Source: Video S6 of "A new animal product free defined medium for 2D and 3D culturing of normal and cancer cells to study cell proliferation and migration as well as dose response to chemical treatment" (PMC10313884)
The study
The authors describe a serum-free culture medium in which serum is replaced by defined chemicals and human proteins, and test it on normal and cancer cell lines grown flat, in 3D fibre meshes and as spheroids.

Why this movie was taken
It is the untreated MiaPaCa-2 (human pancreatic cancer) spheroid condition, without fibroblasts or drug. Spheroids formed over 5 days on a rotating shaker, then were placed on flat Primaria plastic for 24 h before imaging. Label-free phase holographic microscopy (HoloMonitor M4), single panel: signal comes from the phase shift of light, so thicker parts of cells show and very thin cytoplasm may be invisible. The colour scale is not given. Filming started with the spheroid edge at the edge of the field. One image every 5 min for 72 h; no clock or scale bar is visible in the frames supplied.

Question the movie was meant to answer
How do cells at the edge of a cancer-cell-only spheroid behave on a flat surface in this medium over three days?

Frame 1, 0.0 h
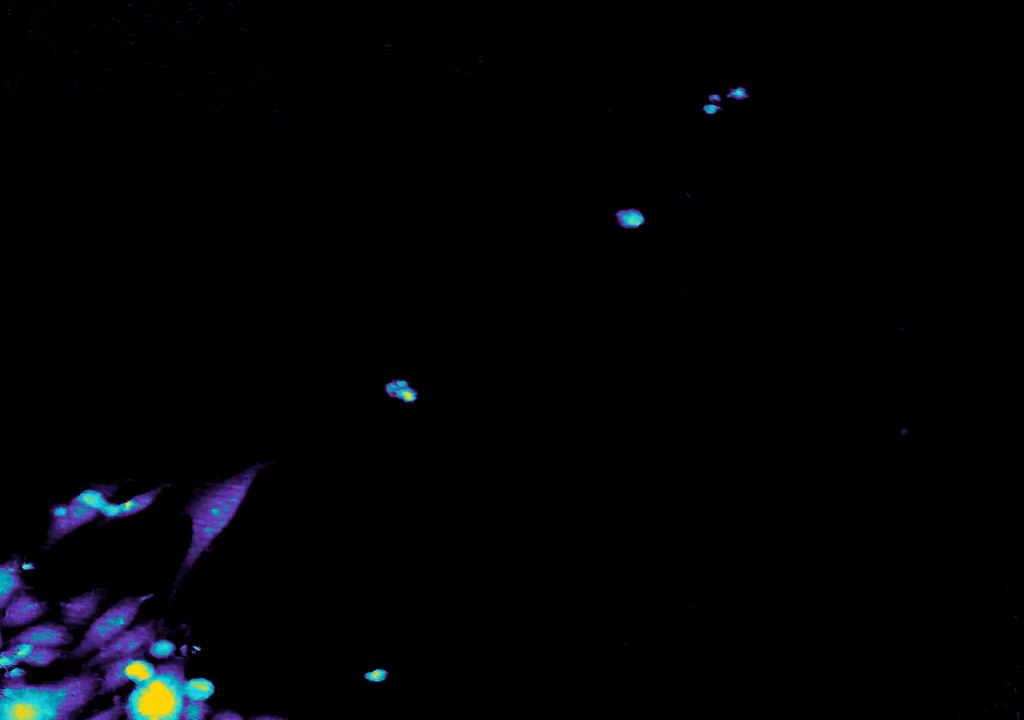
The system is the edge of a spheroid of MiaPaCa-2 cells, a pancreatic cancer line known from other work to carry mutant KRAS and p53 (PMC4756684) and to be quasi-mesenchymal (PMC11640004). E-cadherin has nevertheless been detected in it (PMC4756684), so how tightly these cells cohere cannot be assumed. In suspension such cells hold mainly to one another. On charged Primaria plastic they can engage integrins with adsorbed or self-secreted matrix, build actin-based protrusions and crawl outward. With no serum, fibroblasts or drug, the movie tests whether the defined medium and the cells' own signals sustain spreading, migration and division.

After 24 h on plastic, that transition has already begun. Cells beside the spheroid have flattened into thin spindles and polygons, their thicker centres probably marking nuclei and surrounding cytoplasm. One long cell has moved ahead of the group or been left there, drawn into narrow processes at both ends; a single frame cannot tell which end leads. Nearby, another small group lies apart from the main front, with compact bodies on or against its spread cells. The optically thickest rounded masses at the edge could be stacked spheroid cells, or cells that are mitotic, poorly attached or dying. Most of the surface ahead is unoccupied, apart from scattered small compact bodies, probably shed fragments or unspread cells, so outgrowth has ample free space.

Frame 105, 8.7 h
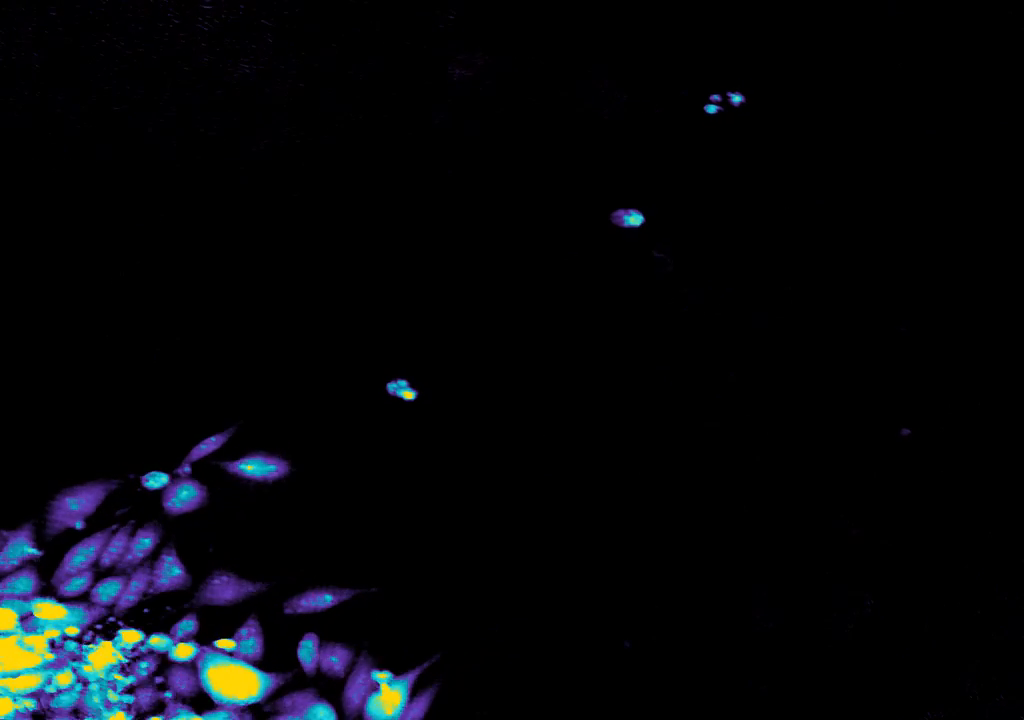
The spheroid edge is advancing by crawling and by division, so the serum-free medium is supporting both within hours. The scout cell answers which end led: it withdrew its spheroid-facing tail by 2.9 h and broadened outward. It then divided: it was thick and round by 5.8 h, had cleaved into two blebbing halves by 6.8 h, and by 8.1 h both daughters had parted and flattened again. Mitosis therefore interrupted its spreading for only about two hours. Other edge cells rounded briefly, as in mitosis.

Behind them, spread cells now fill more of the ground, and the thick spheroid body has moved into view since about 4.3 h, perhaps pulled by its adherent cells. Its jagged signal probably reflects phase-measurement failure in thick material. The largest rounded mass has travelled outward and stayed thick throughout, which argues against ordinary mitosis and suggests a clump or giant cell. One incoming cell met a compact body and now carries it on or against itself. The distant bodies stayed put and unspread, so are probably dead cells or fragments.

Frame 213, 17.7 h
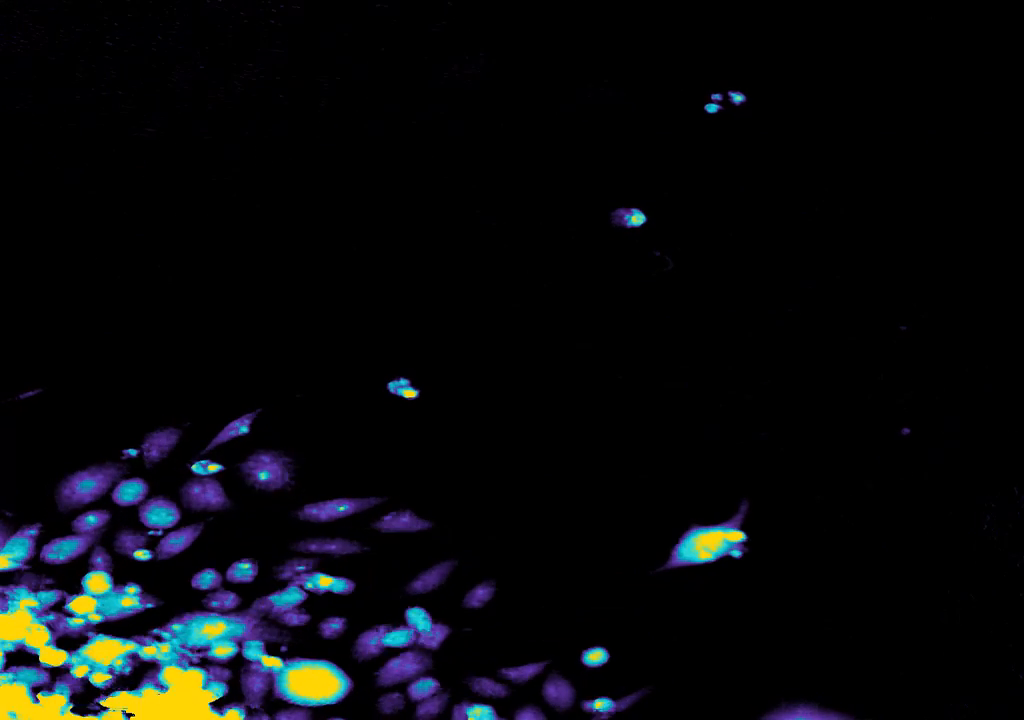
Edge cells are dispersing individually, and division is supplying more of them. Two of them rounded and thickened at about 10.2 h; one had cleaved by 10.5 h and the other by 11.2 h, and small spread daughters occupied their places soon after. A third was round at 12.3 h and two-lobed by 13.0 h. Another rounded at 16.2 h, was splitting by 16.8 h and left two small neighbours by 17.7 h. Mitosis thus runs to completion without serum, each cell rounding, cleaving and respreading within an hour or two. Many migrants are spindles separated by gaps; weak cell–cell adhesion would give this, but cytoplasm too thin to detect could bridge some gaps.

Motility differs greatly between neighbours. The cell bearing compact bodies broke away, ran fastest between about 11.7 and 14.7 h and kept its cargo, so the bodies are firmly attached or partly engulfed. It then thickened and almost stopped until 16.2 h, and has now re-extended processes without visibly dividing. Retraction and re-adhesion could explain this; so could an unsuccessful mitosis. The scout's outer daughter, rounded and flat, barely moved, probably for lack of a dominant front. The giant thick mass crept outward undivided, and more thick spheroid material came into view.

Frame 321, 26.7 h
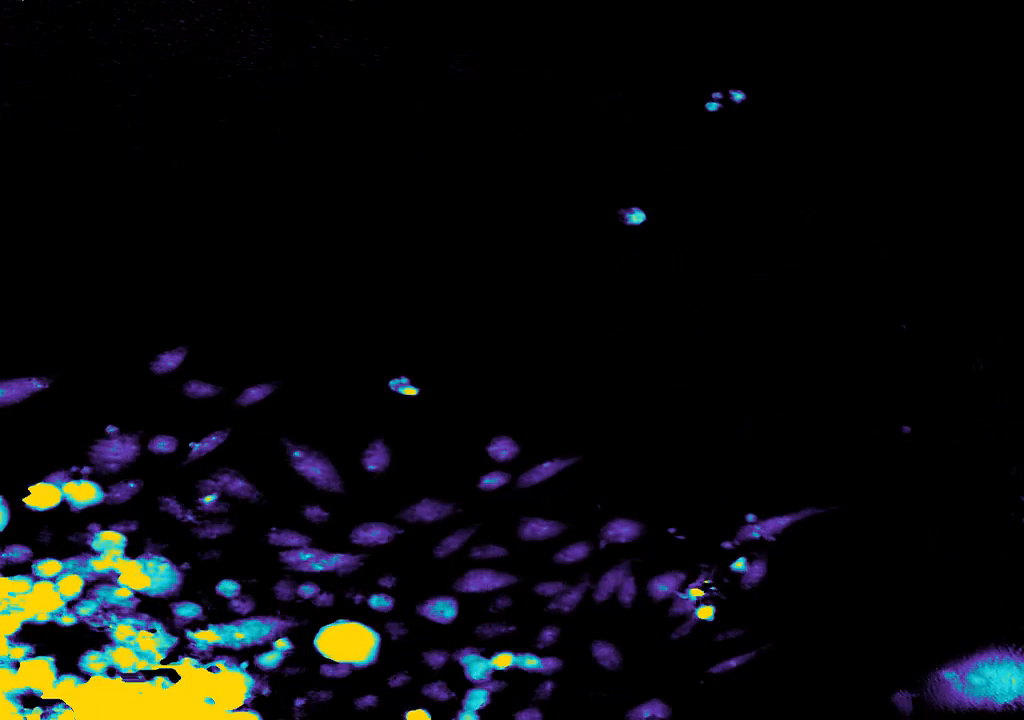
Division is now clearly feeding the outgrowth. A leading cell thickened at about 22.3 h and was two adjacent cells by 23.7 h. A second, nearby, rounded and left a pair over the same period. A third was a thick two-lobed dumbbell at 25.2 h, as in late cytokinesis, and is now two small flat cells. Daughters respread and separate within a few hours, so each division quickly adds migrants, and single cells fill ground that was empty at 17.7 h.

The cargo-bearing cell rounded into a lobed, process-free mass by 20.7 h, then bristled with blebs for several hours as the front reached it, and by 24.6 h had broken into scattered compact bodies. Blebbing followed by break-up suggests apoptosis, though no marker tests this, and flat cells among the debris could include daughters.

The scout's outer daughter stayed put until about 25 h, then elongated, having probably re-established polarity. The giant mass crept on undivided, and a very large spread cell or cluster moved further into view ahead of the front.

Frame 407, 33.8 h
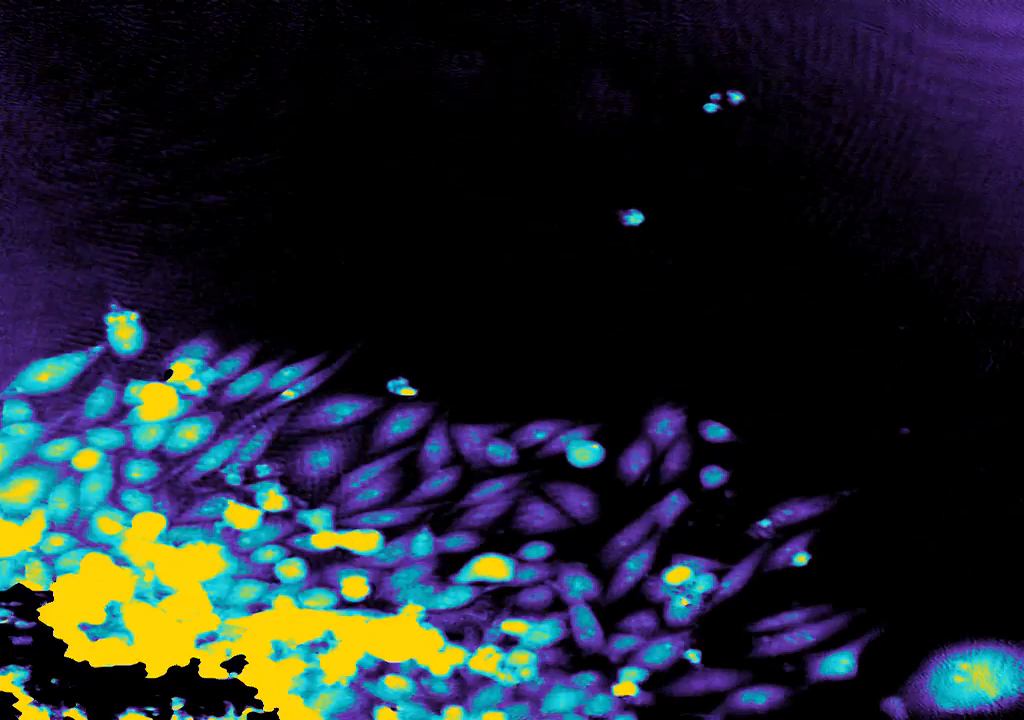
The outgrowth is filling in more than lengthening: the leading cells gained only modest ground, while crawling cells, new daughters and incoming spheroid material crowded the area behind. The scout's outer daughter has now divided in turn: it rounded at 27.3 h and was two cells by 28.3 h. Born at 6.8 h, it completed a full cycle in about 21.5 h, so this medium supports successive divisions. A front cell round at 32.8 h is now two small neighbours, and a rounded cell farther back had become an adjacent pair by 29.1 h.

The abrupt apparent thickening at 33.8 h comes with a raised background, so it is not growth. It does reveal thin cytoplasm: the cells are broad, with long outward-pointing processes, and many touch or nearly touch, so gaps at lower baseline do not prove weak adhesion.

A clump of rounded cells moved outward among the spread cells, formed a lobed cluster by 30.2 h, then split, leaving one knobbly cell at the front, possibly blebbing or carrying debris. The giant mass elongated and re-rounded repeatedly before thick spheroid material reached it, which favours a deformable cell clump. Farther along the front, a spindle carries a compact body, probably from the earlier debris.

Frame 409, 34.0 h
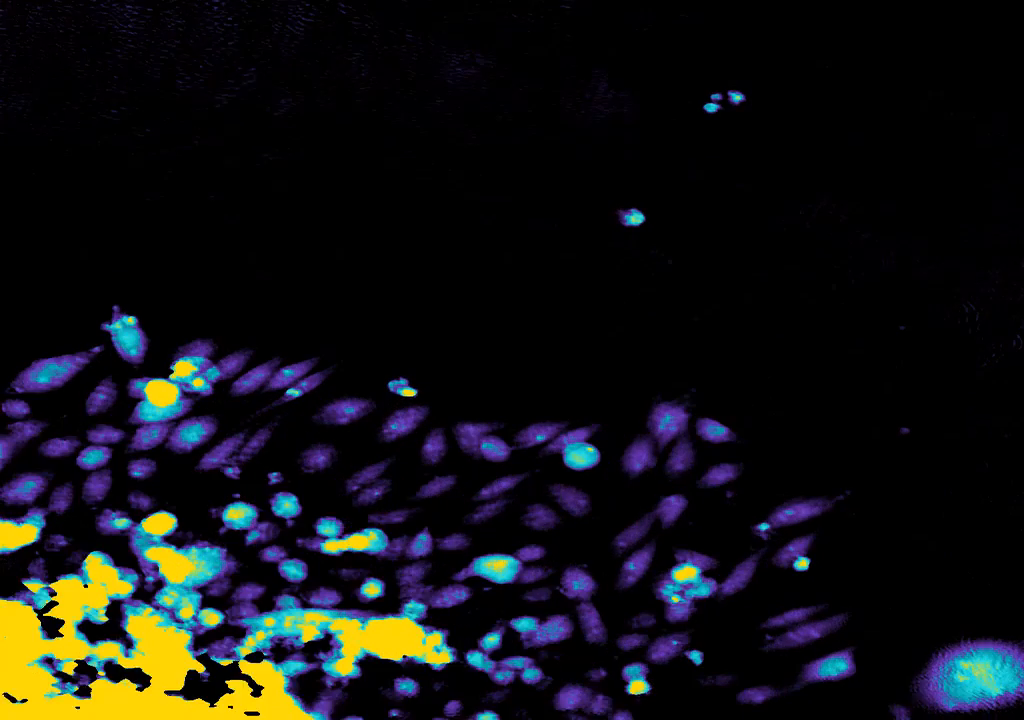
The outgrowth barely advanced in this brief interval. The apparent thinning of almost every cell coincides with loss of the raised background, so it is a measurement reset, not shrinkage or retraction. Processes and thin margins have dropped below detection, and the gaps that reappear between spread cells do not show that contacts were lost.

Real change is confined to a few cells. Both small front neighbours, probably daughters, were compact and round and are now flatter and more elongated, consistent with rapid respreading after division. The knobbly front cell also narrowed but keeps its knobs. Several rounded cells near the spheroid shifted by up to about a cell diameter while spread neighbours held position, so they are probably weakly attached or resting on other cells. The thick spheroid's altered outline cannot be read as movement, because its phase signal is unreliable.

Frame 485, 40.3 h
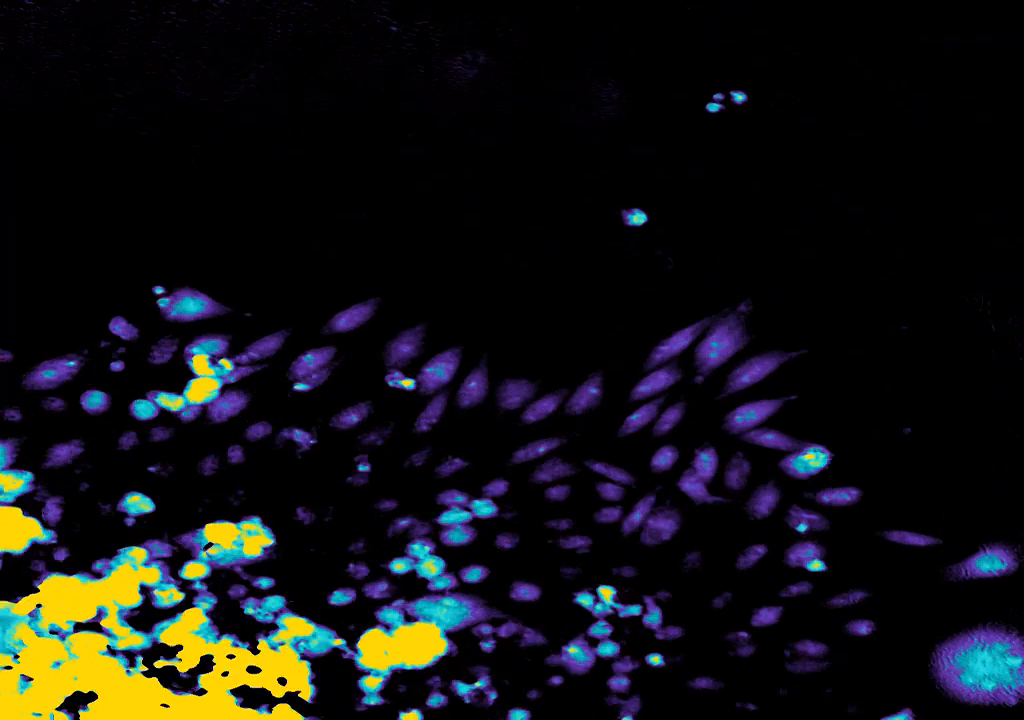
The outgrowth is lengthening again, unevenly. The strongest advance comes from neighbouring spindles forming a wedge, with tapered ends pointing into empty ground. Shared alignment suggests contact inhibition of locomotion or crowding steers them, without requiring tight junctions. A cell near the very large body travelled several cell lengths past it, mostly after 36 h, whereas the large body barely moved. Another cell, apparently carrying thick material, also advanced several cell lengths, so cargo need not prevent migration.

Division continues: a thick rounded cell at mid-front was cleaving at 34.2 h and was two adjacent cells by 34.8 h, and a leading flank spindle rounded at 35.7 h and was a pair by 36.3 h. The knobbly leader turned, broadened and kept its knobs mainly at its rear, favouring attached debris over blebbing. The compact debris in mid-front stayed put as spread cells overtook it. Behind it, rounded cells repeatedly rearranged as a chain or clump, consistent with loose attachment. The smaller, separated cells toward the spheroid largely reflect lost thin-cytoplasm signal: broad bodies and long processes were detectable at 38.2 h.

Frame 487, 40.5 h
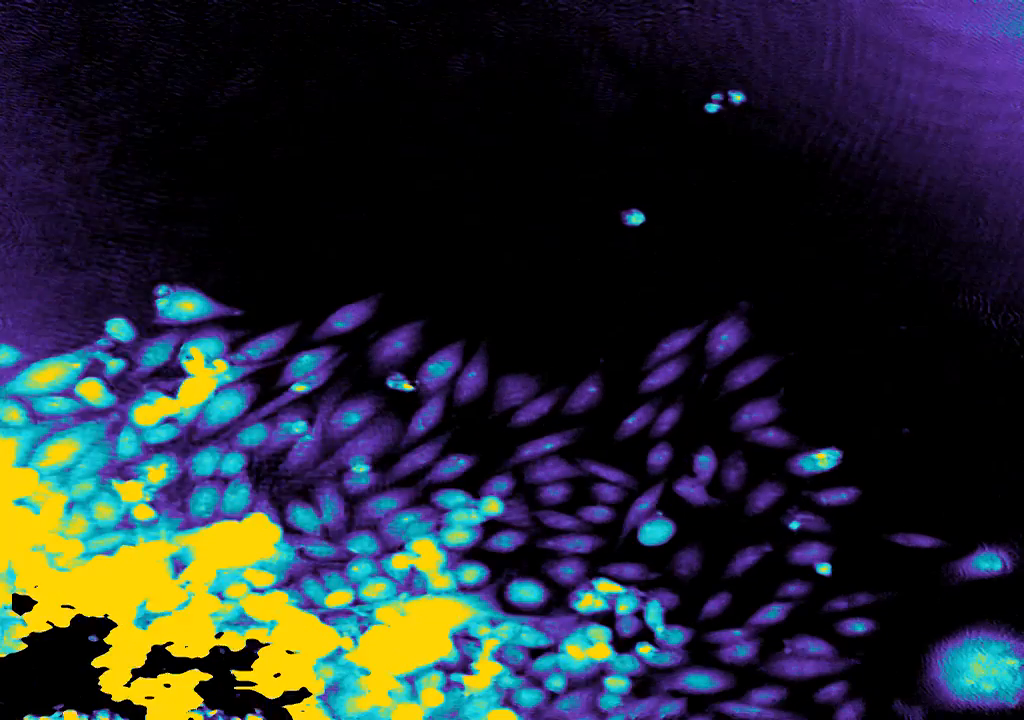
A cell behind the front has probably entered mitosis. It lies beside a spindle, was flat at 40.3 h and is now compact, round and much thicker, while several adjacent cells stayed thin. Rounding this fast fits loosened adhesions and a contracting actomyosin cortex with rising internal pressure, although detachment or early death could look the same until daughters appear. If it is mitosis, the serum-free medium still supports division at 40 h, within the crowded outgrowth. Another round cell, nearer the spheroid, is a weaker case: it was already compact at 40.3 h, and the raised background exaggerates its thickness.

The front itself barely moved, and the knobbly leader and the chain of rounded cells largely kept their places. Most of the sudden thickening and filling toward the spheroid comes with a raised background, so it is not growth. It does show broad cells in a nearly continuous layer there, with closely apposed pairs that could be sisters, so lost signal accounts for most of the separation seen at 40.3 h.

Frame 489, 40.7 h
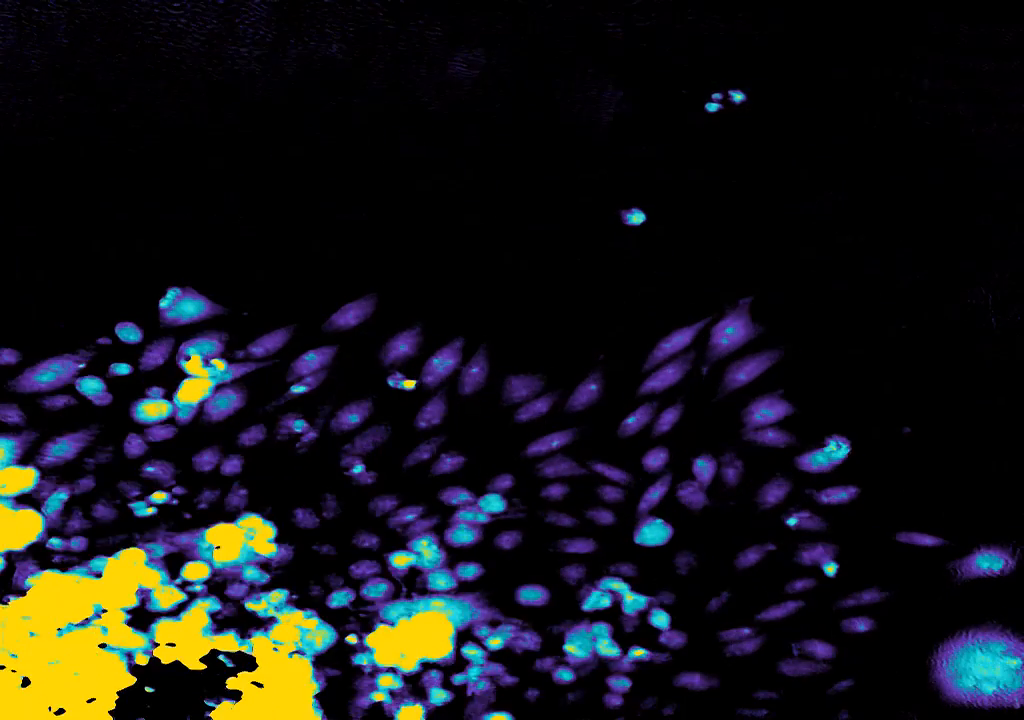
The outgrowth barely changed position in these few minutes. The sudden apparent thinning and separation of cells toward the spheroid accompanies loss of the raised background, so it is not retraction or lost contacts.

The rounded cell beside the spindle remains compact and much thicker than its neighbours, in a region where the baseline shifted little. That persistence fits mitosis, which usually takes longer than this, but no cleavage or daughters are visible. The round cell nearer the spheroid now looks smaller, oval and thinner, as it did before the baseline rose, so nothing supports mitosis there.

The lower baseline also separates the chain behind the knobbly leader into distinct rounded cells, apparently sitting against or over spread ones, which supports a loose clump rather than one giant cell. The leader still carries its knobs at the rear. Two closely apposed cells behind the chain also kept their places, consistent with sisters, though their division was not seen.

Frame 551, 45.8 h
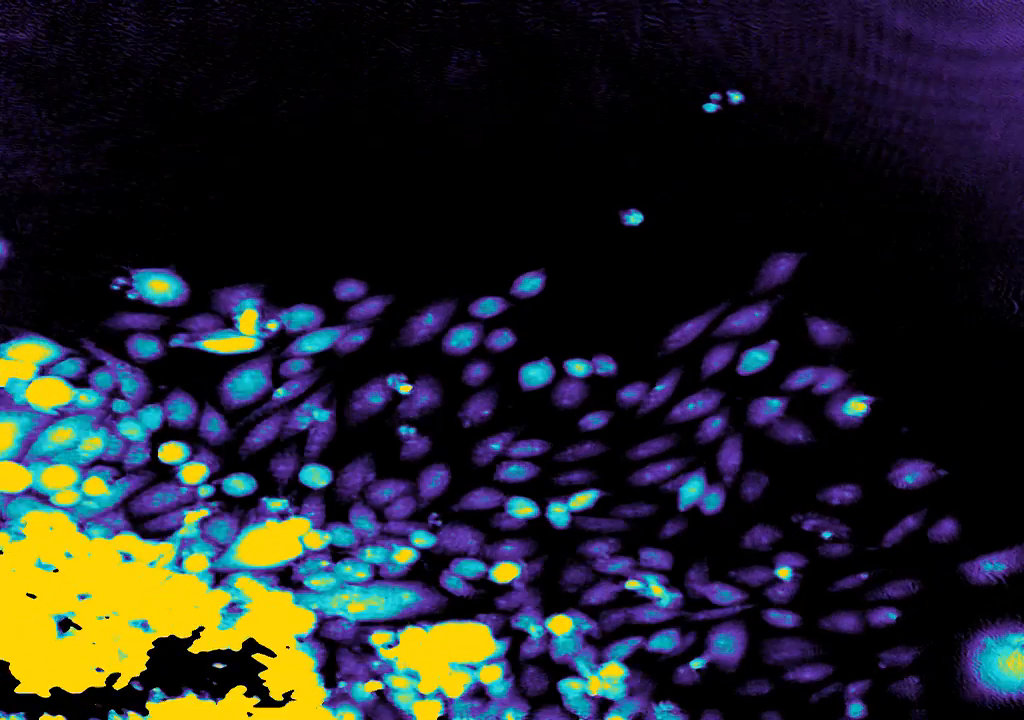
Division is replacing and multiplying the leaders themselves. A broad, flat cell at the wedge tip rounded and thickened by 42.4 h, was two-lobed at 42.7 h and was two small cells by 43.2 h. These respread and parted within about two and a half hours, and one daughter, polarised again, now leads the wedge. A cell just behind it rounded at 41.5 h and left a small pair by 42.4 h, and similar thick, close pairs appeared along the middle of the front. Division therefore only briefly interrupts migration, and the front has advanced mainly at the wedge and in mid-front. The 40.7 h candidate was mitotic: it stretched at 41.3 h and had cleaved into two bodies by 41.5 h, which then drew apart, about an hour after it rounded.

The knobbly leader crept outward as its knobs strung out beyond its visible body, further favouring attached debris over blebbing. Beside the spheroid, a lobed clump became a smoother dome, possibly by compaction. Broad, thick cells spread out from the flank, although the raised background exaggerates how filled that area looks.

